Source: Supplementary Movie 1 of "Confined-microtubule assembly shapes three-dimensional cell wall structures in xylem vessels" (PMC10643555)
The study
The authors ask how plant water-conducting (metaxylem) vessel cells build three-dimensional cell wall arches over their pits, the areas where the secondary wall is not thickened. They compare wild-type Arabidopsis thaliana with plants mutated in two microtubule-associated proteins, MAP70-1 and MAP70-5, and also test MAP70-5 in tobacco leaves and on purified microtubules.

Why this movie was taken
It is the wild-type half of a pair; Supplementary Movie 2 shows the map70-1 map70-5 double mutant. It films a metaxylem vessel cell of a wild-type plant expressing GFP-EB1b from the XCP1 promoter. EB1b binds the growing plus-ends of microtubules, so bright signal reports where microtubules are growing. Single greyscale panel. According to the methods, metaxylem cells were observed in 7-day-old seedlings, apparently by spinning-disk confocal microscopy. Images were taken every 2 s; 60 frames, about 2 min in all; no clock is printed. Scale bar 5 µm. Pits are not labelled in the frames.

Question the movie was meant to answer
Where in the cell do microtubule ends grow, and along what paths do they move?

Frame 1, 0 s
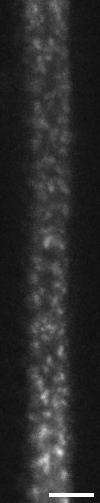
This metaxylem vessel cell is maturing into a water pipe, and its cortical microtubules are the template for its wall. From other work, cellulose synthases follow cortical microtubules, so secondary wall thickens where the array is dense. Pits stay thin where ROP11 GTPase and its effector MIDD1 promote local microtubule disassembly. In metaxylem, the thickening also grows inward over the pit's edge as an arch, and the study asks how MAP70-1 and MAP70-5 help microtubules shape it. GFP-EB1b binds briefly to the newly polymerised end of each microtubule, so it reports growing plus-ends but not stable or shrinking polymer.

Here many microtubules appear to be growing at once: EB1b forms dozens of short, separate spots along the whole visible cell, which is about 4–5 µm wide. The spots are unevenly spread, lining several dim, rounded gaps of roughly 1–2 µm, as in the close-up, where bright ends partly surround a darker patch. These gaps are probably pits, with growth concentrated in the surrounding cortex, but one frame cannot exclude chance spacing of the ends. Nor can it give direction. If the gaps are pits, they should stay put while plus-ends pass between them, curve along their rims or enter and vanish.

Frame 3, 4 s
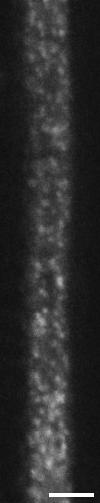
The growing ends turn over within seconds while parts of the layout hold, as expected if individual microtubules are dynamic but their growth is guided by a more stable cortical pattern. Midway along the cell, an elongated EB1b-poor gap stays in nearly the same place, with growing ends along both flanks and a bright new spot on one of them by 4 s. That supports reading this gap as a pit. The gap in the lower cell is less convincing, because it narrows and changes outline as EB1b signal appears across part of it.

Several bright spots fade, and a short transverse patch of growth appears in the upper half. A few single spots shift by about 0.3–0.5 µm over these 4 s, or 5–8 µm per minute, within or close to published plus-end growth rates for plant cortical microtubules, 3.7 µm per minute in one source and 7.4 in Arabidopsis cotyledon epidermis [PMC10251582, PMC5443160]. Growth can explain those shifts, but not the sudden patch; fresh growth, pausing and ends moving through focus probably contribute. With spots this crowded, I cannot yet assign paths around the rims.

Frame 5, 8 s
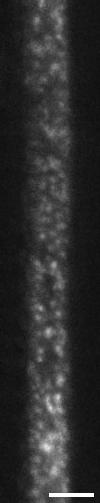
Microtubule growth keeps renewing around the mid-cell gap, strengthening the case that it is a pit. The gap stays in place through 8 s, although its outline shortens, and its flanks still carry EB1b after the brightest spot there fades. A second EB1b-poor area just below it also has growing ends on both sides, so it may be another pit. By contrast, the small dark hole near the lower end at 4 s narrows and fills by 8 s, so it was more likely a passing space between ends.

Below mid-cell, one end can be followed frame by frame: its spot moves obliquely inward from one flank at roughly 10 µm per minute, a plausible single plus-end.

In the lower cell, a slanting streak of EB1b gives way to a curved one, about 2 µm long, partly enclosing a small dark centre. This could be growth bending along a rim, but the rearrangement is too fast for one plus-end; several neighbouring ends probably overlap. Below it, a bright spot appears at 6 s and stays nearly stationary, perhaps where several ends converge. The curve suggests a path, but does not yet show an end travelling along it.

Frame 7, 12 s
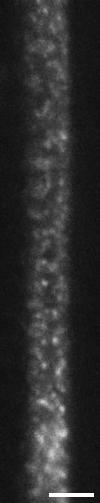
Growth regroups within seconds, yet EB1b keeps returning to the same cortical zones, as expected if a longer-lived template guides short-lived ends. In the upper half, two transverse patches persist from 8 to 12 s with dimmer cortex between them, probably bands of dense microtubules between pits. At mid-cell, the lower gap still has ends along both flanks. The upper gap is encroached on from its rim by a brightening spot, so its boundary is not absolute.

In the lower cell, the 8 s curve opens by 10 s, so its small dark centre was probably a chance space rather than a pit. The slanting streak gives way to a nearly transverse one bordering the upper side of a dim patch about 2 µm across, a new pit candidate. This resembles an end turning along a rim, but the roughly 1 µm jump between 10 and 12 s is too fast for growth; different ends are probably lighting neighbouring parts of the border.

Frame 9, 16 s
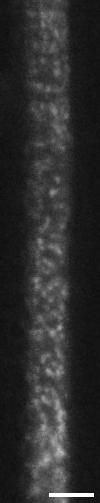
Microtubule growth now outlines the lower-cell pit candidate more fully. At 12 s its upper border was the clearest; at 14 s EB1b curves over the top and down one flank, and by 16 s ends form a broken line about 3–4 µm long down that side, with a shorter line opposite. The centre stays dim though narrower, so this is now one of the better pit candidates. Growth along a rim fits, probably guided by microtubules already bundled there, but several ends must contribute.

Elsewhere the picture is mixed. Of the two transverse patches in the upper half, the upper one fades and a thin row of ends crosses the formerly dimmer cortex beside it. The lower one dims but still carries more EB1b than the cortex above and below it, as it has since 0 s, so it may mark a lasting bundle. EB1b spots fill much of the lower mid-cell gap. The upper gap narrows partly because an end grows past its lower edge: a spot that appeared on one flank at 10 s runs obliquely toward the opposite flank at about 10 µm per minute. Microtubules can therefore grow into this area, which fits either a pit that is not yet cleared or an ordinary space between ends. A small focus shift may add to the change.

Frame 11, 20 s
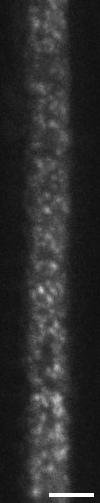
The lower-cell pit candidate survives another 4 s of turnover, good support for a stable pattern guiding short-lived growth. EB1b still marks its top and both flanks around a dim centre, but the nearly continuous line of ends down one flank breaks into separate clusters by 20 s. That line was therefore probably several microtubules growing together, not one long path. The lowest cluster stays almost in place, probably a site where growth repeatedly renews or ends converge.

In the upper half, a rounded EB1b-poor area about 2 µm across becomes clearer, with ends gathered along parts of its border, making it another pit candidate. A narrower gap also opens just above the lower candidate, but is too recent to call.

At mid-cell, several ends now grow along parallel oblique lines. A bright spot shifts about 0.4 µm between 18 and 20 s, and two spots ahead of it move the same way at about 10–12 µm per minute. In the upper half, another end runs the opposite way along the same slant, covering about 0.9 µm in 4 s. Growth here is faster than the 7.4 µm per minute reported for Arabidopsis cotyledon epidermis [PMC5443160], and microtubules sharing one oblique direction seem to point their plus-ends both ways.

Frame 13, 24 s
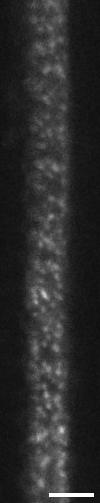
The lower-cell pattern is less stable than I thought: growth now enters the leading pit candidate as well as edging it. EB1b weakens along its flank by 22 s, and by 24 s separate ends lie across the formerly dim centre while bright spots gather at its lower corners. Either microtubules are growing into the pit, where other work suggests MIDD1 would promote their disassembly, or this was never a single pit. The lower cell blurs at 22 s, so focus may contribute. The narrower gap just above fares better, staying dim between growing ends on both flanks, and now counts as a pit candidate. The upper-half candidate becomes less distinct.

At mid-cell, the bright spot of 20 s keeps to its oblique line, moving about 0.5 µm in 4 s and stretching into a comet along that line, as EB1b does on a growing end. Two ends ahead of it run parallel, and others in the upper half grow the opposite way along the same slant. Their speeds, about 7–13 µm per minute, are high but shared by many ends while the cell itself stays still, so this is growth rather than drift.

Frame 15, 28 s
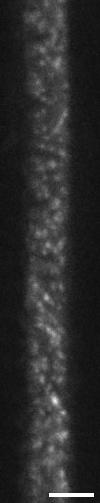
Microtubule growth now falls along several slanted lines, suggesting that many ends in this cortex follow oblique rather than strictly transverse paths. By 28 s, EB1b forms a straight streak about 2–3 µm long near one edge of the upper half and another of similar length, slanting the opposite way, below mid-cell. At normal growth speeds, one plus-end could not lay these down in 2 s. They are probably several ends aligned on shared bundles, or EB1b along microtubule sides, perhaps revealed by a focus change, since much of the cell's fine pattern changes together.

The mid-cell end I followed lengthens at 26 s, then sits roughly 0.4 µm farther along the same oblique line at 28 s. About 6 µm per minute strengthens it as a growth track.

In the lower cell, separate ends partly ring a dim patch about 1 µm across at 26 s. Its centre stays dim at 28 s, but one flank fades while EB1b brightens at the upper rim, so it remains only a pit candidate.

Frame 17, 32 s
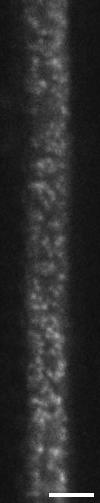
Microtubule growth briefly frames a larger EB1b-poor area in the lower cell. At 30 s, ends line both flanks of a dim strip about 1–2 µm wide and several micrometres long, with bright spots at its top and base. By 32 s the bright top spot has faded and growing ends lie across the upper part, while the lower part stays dim between the flanks. The clusters on one flank and at the base barely move, as expected of sites of repeated growth, so this remains a pit candidate, though a single pit need not span the whole strip.

Both slanted streaks from 28 s are short-lived: the upper breaks into separate ends, the other into a compact cluster. That favours several briefly aligned ends, or a focus change, over long individual tracks. In the upper half, a short row becomes a curve about 2 µm long, a possible rim path, but too fast for one end.

Single ends instead keep to straight oblique lines. One, which can be followed from 16 s, crosses about 3 µm of cortex just below mid-cell and nears the far flank at 32 s, averaging about 12 µm per minute. The bright mid-cell end fades at 30 s and is lost by 32 s; it may have stopped growing or left focus.

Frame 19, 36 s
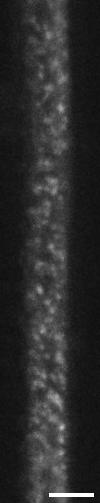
Growth in the lower cell gathers on a slanted path and along one flank, both of which outlast a single frame. By 34 s the transverse row has given way to an oblique streak of EB1b about 2 µm long, and unlike those at 28 s it is still there, though broader, at 36 s. Several ends probably share a bundle, since the streak forms too fast for one. Below it, a bright flank spot barely moves while other ends line up beneath it, and a second slanted line now borders the dim lower strip opposite. The strip remains a pit candidate, but its base clusters weaken, so they were less lasting than I suggested.

At mid-cell, a transverse row flares at 34 s directly above the dim gap. It lies on a narrow band that has stayed richer in EB1b than its neighbours since the start, so growth is recurring on one border while the gap beneath stays dim.

In the upper half, one spot shifts steadily by nearly 1 µm over 4 s while a neighbour stays put. At about 14 µm per minute it is at the fast end for this cell, but it keeps one straight oblique line, so a single plus-end is the simplest reading.

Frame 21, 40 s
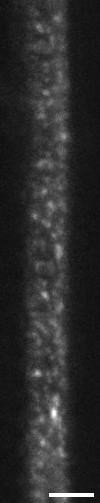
One microtubule end near mid-cell now gives the clearest path so far. Its EB1b spot keeps its shape and moves obliquely down the cell in two similar steps, about 0.8 µm in 4 s, continuing a straight line begun at 32 s, while a transverse cluster in the upper half barely shifts, so whole-cell drift cannot explain it. Its overall speed since 32 s, about 9–11 µm per minute, matches other ends followed in this cell, so I read it as one growing plus-end. Other ends advance along the same slant, some toward the opposite end of the cell.

In the lower cell, the oblique streak shortens as a second patch of growth appears below it at 38 s, and by 40 s that patch condenses in place into the brightest spot in the cell. One plus-end is unlikely to brighten so much; probably several meet or overlap, perhaps on a shared bundle. The bright flank spot from 36 s is gone, and EB1b now persists inside the dim strip, weakening its case as a single pit.

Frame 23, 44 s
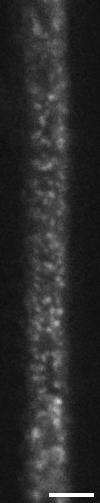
Growth in the lower cell spreads out from a single focus. The brightest EB1b spot becomes an irregular cluster by 42 s and a broken row of three spots, nearly 3 µm long, along one flank by 44 s. That supports several plus-ends having overlapped there, perhaps on a shared bundle, because one end could not divide like this. Beside and below the row, a dim patch 1–2 µm across now has a bright spot on its opposite flank and growth at its base. It is a pit candidate, but only just outlined.

In the upper half, the transverse cluster persists through 44 s, probably a site of repeated growth, while a slanted streak above it lasts only about one frame.

The mid-cell end continues along its oblique line, another 0.6–0.7 µm in 4 s. Another end at mid-cell grows the opposite way on the same slant, and further ends in both halves follow parallel lines. Motion in two directions at once rules out drift as the cause: the ends are growing, at about 8–13 µm per minute, through an array aligned obliquely to the cell's long axis with plus-ends pointing both ways.

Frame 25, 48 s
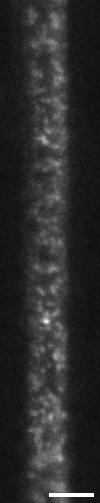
Microtubule growth now surrounds the newest lower-cell pit candidate more completely. Its centre stays dim from 44 to 48 s while EB1b lines both flanks and the base, even though the row of three spots above it bends into a curve by 46 s and disperses by 48 s. Persistence through that turnover fits a pit bordered by repeated growth, although 4 s is still short.

Just below mid-cell, another EB1b-poor area, roughly 1.5 µm across, also stays open. Of two bright spots above it at 46 s, one moves about 0.3 µm across the cell and becomes by far the brightest at 48 s, while a second tracked end approaches obliquely from the opposite side and comes within about 0.8 µm of it. Ends from opposite directions are probably converging on one site, which would explain the sudden brightening.

In the upper half, the transverse cluster persists but broadens. At mid-cell, growth cups the lower side of a small dim gap at 46 s, then forms a transverse row about 2 µm long on the band that has gathered EB1b since the start. The end followed from 32 s reaches about 2.2 µm from its first position by 48 s, still on a straight line.

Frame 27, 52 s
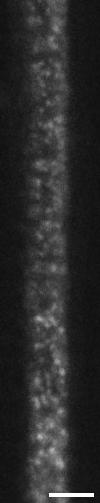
Growth disperses from its brightest site because ends that met there move on. Just below mid-cell, the brightest EB1b spot of 48 s dims but keeps travelling, about 0.9 µm across the cell in 4 s, while the end approaching from the other side continues past it. By 52 s the two lie about 1.5 µm apart in a bent, broken row. This is good evidence that plus-ends growing in opposite directions crossed at one place. The EB1b-poor area beneath stays partly open, and growing ends form an oblique line down one flank, strengthening it as a pit candidate.

The newest lower-cell candidate weakens: its outline breaks up at 50 s, and by 52 s separate ends lie in or across its formerly dim centre. It may be a pit that microtubules grow into, or only a passing space.

In the upper half, a transverse band stays in place as the bright cluster above it fades, probably because growth renews along shared microtubules. Below the band, a narrow gap opens between flanking ends by 52 s, too recent to call. The mid-cell row also holds position but fades to one main spot. Further ends below mid-cell run along parallel oblique lines in opposite directions, at about 10–11 µm per minute.

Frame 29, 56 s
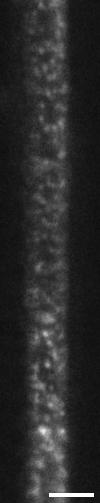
Microtubule growth regathers near the cell's lower end while more lasting cortical sites keep their places. One EB1b spot broadens into a cluster more than 1 µm long at 54 s, then condenses within about 0.3 µm as the cell's brightest spot. An end that can be followed obliquely since 50 s, at about 11 µm per minute, passes through this cluster, so it probably overlaps others already growing there. A spot on the opposite flank also persists. From the cluster, growth extends as a broken oblique band, too quickly for one end. Below it, a dim area about 2 µm across stays bordered on both flanks, making it another pit candidate.

Just below mid-cell, ends still line the oblique flank of the earlier candidate, but a brightening spot at its lower edge leaves it smaller. In the upper half, a short transverse row becomes a cup around a dim patch by 56 s, a possible rim path but too recent to call. The mid-cell row's main spot fades as another brightens about 1.7 µm across the cell, which favours separate ends renewing growth there over one travelling end.

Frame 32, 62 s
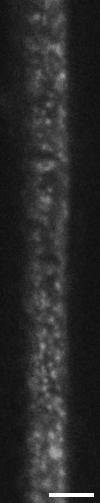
Growth in the lower cell separates from its brightest site, and this time the ends can be followed. The condensed EB1b cluster of 56 s resolves into two spots about 0.5 µm apart by 58 s, 0.9 µm by 60 s and 1.6 µm by 62 s. One of them is the end that entered the cluster earlier: it keeps to the same straight oblique line at about 11 µm per minute and leaves on the far side. The other moves the opposite way across the cell and could be a second end or a neighbour replacing it. Above them, a dim patch about 1.5–2 µm across stays open between its flanks at 60 and 62 s, making it a pit candidate. The dim area I proposed below the cluster at 56 s now contains growing ends, so that call weakens.

In the upper half, a transverse band about 2 µm wide brightens in place, where EB1b has been enriched since the start, and lasts through 62 s, with a dim area opening beneath it. That fits repeated growth along shared microtubules bordering a pit. Below mid-cell, scattered ends obscure the earlier oblique-flanked candidate.

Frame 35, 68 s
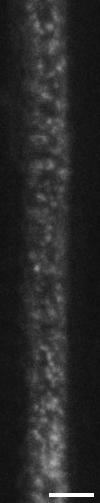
Microtubule growth collects along curved borders, while one upper-half band outlasts the ends that mark it. In the lower cell, the brightest EB1b spot at 66 s is gone at 68 s, when a chain of separate ends about 4 µm long arches over a dim patch roughly 1 µm wide and continues down one flank. Several ends probably share this path, since one could not grow that far in 2 s. The patch is a new pit candidate, but its outline is brief.

The upper-half transverse band widens to about 3 µm by 64 s and holds position before breaking into separate spots at 68 s, supporting renewed growth along shared microtubules. The area beneath stays only partly dim. Above the band, one end crosses the cortex obliquely at about 14 µm per minute; another below mid-cell starts inward from one flank along the same slant.

Near the lower end, the two spots that were growing apart reach about 2 µm by 64 s and then stay at that distance to 68 s. The end I had followed is lost at 64 s near the flank, so growth there probably paused or ended. The dim patch above fills with EB1b signal, weakening it as a pit, although blur there at 68 s may contribute.

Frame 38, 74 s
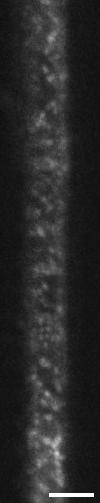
Microtubule growth gathers along one flank of the lower cell, beside a dim patch that stays open from 70 to 74 s and widens to about 1.5–2 µm. At 72 s a chain of EB1b spots several micrometres long curves past this patch and continues down the flank. By 74 s its upper part has faded, while bright spots mark the patch's lower edge and meet the chain at a fork. That fits a pit edged by microtubules converging on a shared bundle. The chain forms too fast for one plus-end, so several must contribute, and the fork could also be overlap.

At mid-cell, the transverse band above the old gap sharpens again by 70–72 s, exactly where rows of ends have recurred since the start, with a dim area still beneath it. The upper-half band weakens but keeps its position. Both fit renewed growth on lasting borders. The arching chain of 68 s is gone by 70 s, so it was probably a chance alignment rather than a lasting rim.

Several single ends can be followed between these sites. They take nearly straight oblique paths at about 10–14 µm per minute, some toward one end of the cell and some toward the other, and none is seen turning around a patch.

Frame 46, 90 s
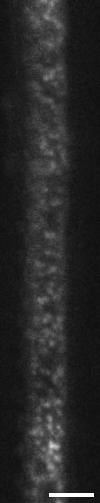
Microtubule growth keeps returning to one site near the lower end, where local renewal outlasts individual ends. The fork of 74 s breaks into two spots by 76 s. By 80–82 s a new V of EB1b lies about 1 µm lower, becomes an oblique streak at 84 s, condenses into the cell's brightest spot at 88 s, and opens into a short transverse row at 90 s. Different ends probably overlap there in turn, perhaps on converging bundles, because one plus-end could not change this way.

Below this site, EB1b partly rings a dim patch about 1–1.5 µm across at 88 and 90 s, a new but brief pit candidate. The patch above the 74 s fork gains diffuse signal by 80 s, weakening that call.

In the upper half, the long-lived band sharpens at 84 s into a shallow curve across most of the cell, then fades in place. The mid-cell band loses its sharp row by 82 s but still carries more EB1b than the cortex beside it, so its growth dims rather than ends.

Many ends are trackable. One below mid-cell travels about 3.2 µm obliquely, from one flank at 64 s to near the other at 80 s, and its neighbours run parallel in both directions at about 6–14 µm per minute.

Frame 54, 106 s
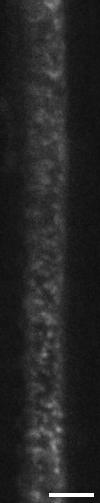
Plus-ends gather again at the renewal site near the lower end, then growth spreads around a neighbouring EB1b-poor patch. The short row of 90 s loosens into a broader cluster by 92 s and separate spots by 96 s, forms a V at 98 s, and condenses into the cell's brightest spot at 100 s. This resembles the V-to-spot sequence of 80–88 s, within about 1 µm, supporting repeated overlap of different ends, perhaps where bundles converge.

By 104 s the bright spot has dispersed, and ends lie above, beside and below a dim patch about 1–1.5 µm across. At 106 s its upper border and one flank are clearer, with a streak along that flank. This is a good but brief pit candidate; several ends must contribute. The ring I proposed below the site at 90 s does not last, so that call weakens.

In the upper half, the transverse band is faint after 100 s as the signal there dims and blurs, but it is still somewhat richer in EB1b than the cortex above and below. Single ends remain visible elsewhere: one in the upper half grows obliquely about 2.5 µm between 94 and 106 s, and another moves the opposite way along the slant in the lower cell at about 9 µm per minute.

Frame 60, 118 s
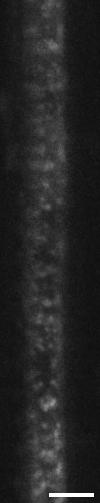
Growth renews at a few fixed cortical sites as the movie ends, while most ends come and go within seconds. In the upper half, an EB1b spot at 112 s becomes a straight transverse band nearly 3 µm long at 114–116 s, on the band seen there since the start, then fades in place. It forms too fast for one end, so several probably grow along shared transverse microtubules. A cluster nearer the cell's upper end brightens from 112 to 116 s, also on a zone that has been EB1b-rich for most of the movie.

In the lower cell, the patch outlined at 106 s fills by 112–114 s, weakening that pit call, although growth keeps returning along its flank. One end can be followed obliquely through this region for 16 s, about 2.7 µm. Above it, a cluster brightens almost in place to become the cell's brightest by 118 s. It occupies the border first seen at 12 s, at the base of an EB1b-poor area that stays open from 114 s but narrows.

Overall, ends travel along nearly straight oblique paths in both directions, and growth recurs at transverse zones that keep their positions for the whole movie. Those zones, with the dim slits beside them, are the best candidates for pits and their borders, but nothing labels them, and no end is seen circling a rim.

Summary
In a maturing metaxylem vessel cell, cortical microtubules template the secondary wall. From other work, they are dense under thickenings and are disassembled at pits by ROP11 and MIDD1. GFP-EB1b marks only their growing plus-ends, so this movie reports growth, not the whole array. Dozens of ends grew at once from 0 to 118 s. About 100 could be followed for at least 8 s. They took nearly straight, parallel paths, usually slanted about 45° to the cell's long axis, roughly half toward each end of the cell, at a median of about 9 µm per minute (mostly 5.5–13). Opposite-going ends crossed below mid-cell at 46–52 s. While ends turned over, the underlying layout held: growth recurred throughout at about five transverse zones, roughly 2.5 by 1.5 µm, some with a dimmer centre and most beside EB1b-poor slits. The clearest were the upper-half band (sharp at 62, 84 and 114 s) and the mid-cell band (34, 48 and 72 s). Many other dim patches 1–2 µm across lasted only seconds. Drift was small, about 0.3 µm in all, but fading and blur weaken the last 20–30 s.

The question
The movie answers much of it. Plus-ends grow across nearly all the visible cortex, along a shared oblique direction and both ways along it. Growth also recurs in fixed transverse zones, which persist from the first half of the movie to the second. These zones and the slits beside them are plausible pits and pit borders, but pits are unlabelled, so which part is the pit is unknown. No end was seen turning around a rim; ends could be followed less often in the two clearest bands than between them, so growth there may be crowded, slower or partly out of focus. The wild type alone cannot show what MAP70 proteins contribute. In the paired mutant movie, much EB1b stays in stationary oblique bands and the ends that move are slower, about 4 µm per minute, but that is one cell each, possibly at different stages.

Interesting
1. Growth was fast: a median near 9 µm per minute, against 7.4 in Arabidopsis cotyledon epidermis [PMC5443160] and 3.7 in another published set [PMC10251582]. Drift cannot explain it, because ends moved in both directions. I am fairly confident in the speed but not its cause; differentiating xylem, temperature or the marker could each contribute. Epidermal cells with the same marker, filmed alike, would decide.

2. The transverse zones kept their places while their spots changed, and two looked like small ovals with dim centres when growth is summed over time. They may be pits edged by recurrent growth, or bundles beneath a thickening. I am confident that they persist, moderately that they reflect wall pattern. Imaging EB1b with MIDD1 or a secondary-wall stain would test this.

3. EB1b near the lower end formed a V, then a bright spot, at 80–88 s and again at 98–100 s, within about 1 µm. Opposite-going or converging ends might repeatedly meet there, as they appeared to do below mid-cell at 48 s. Confidence is low to moderate; a tubulin marker would show whether bundles meet there.

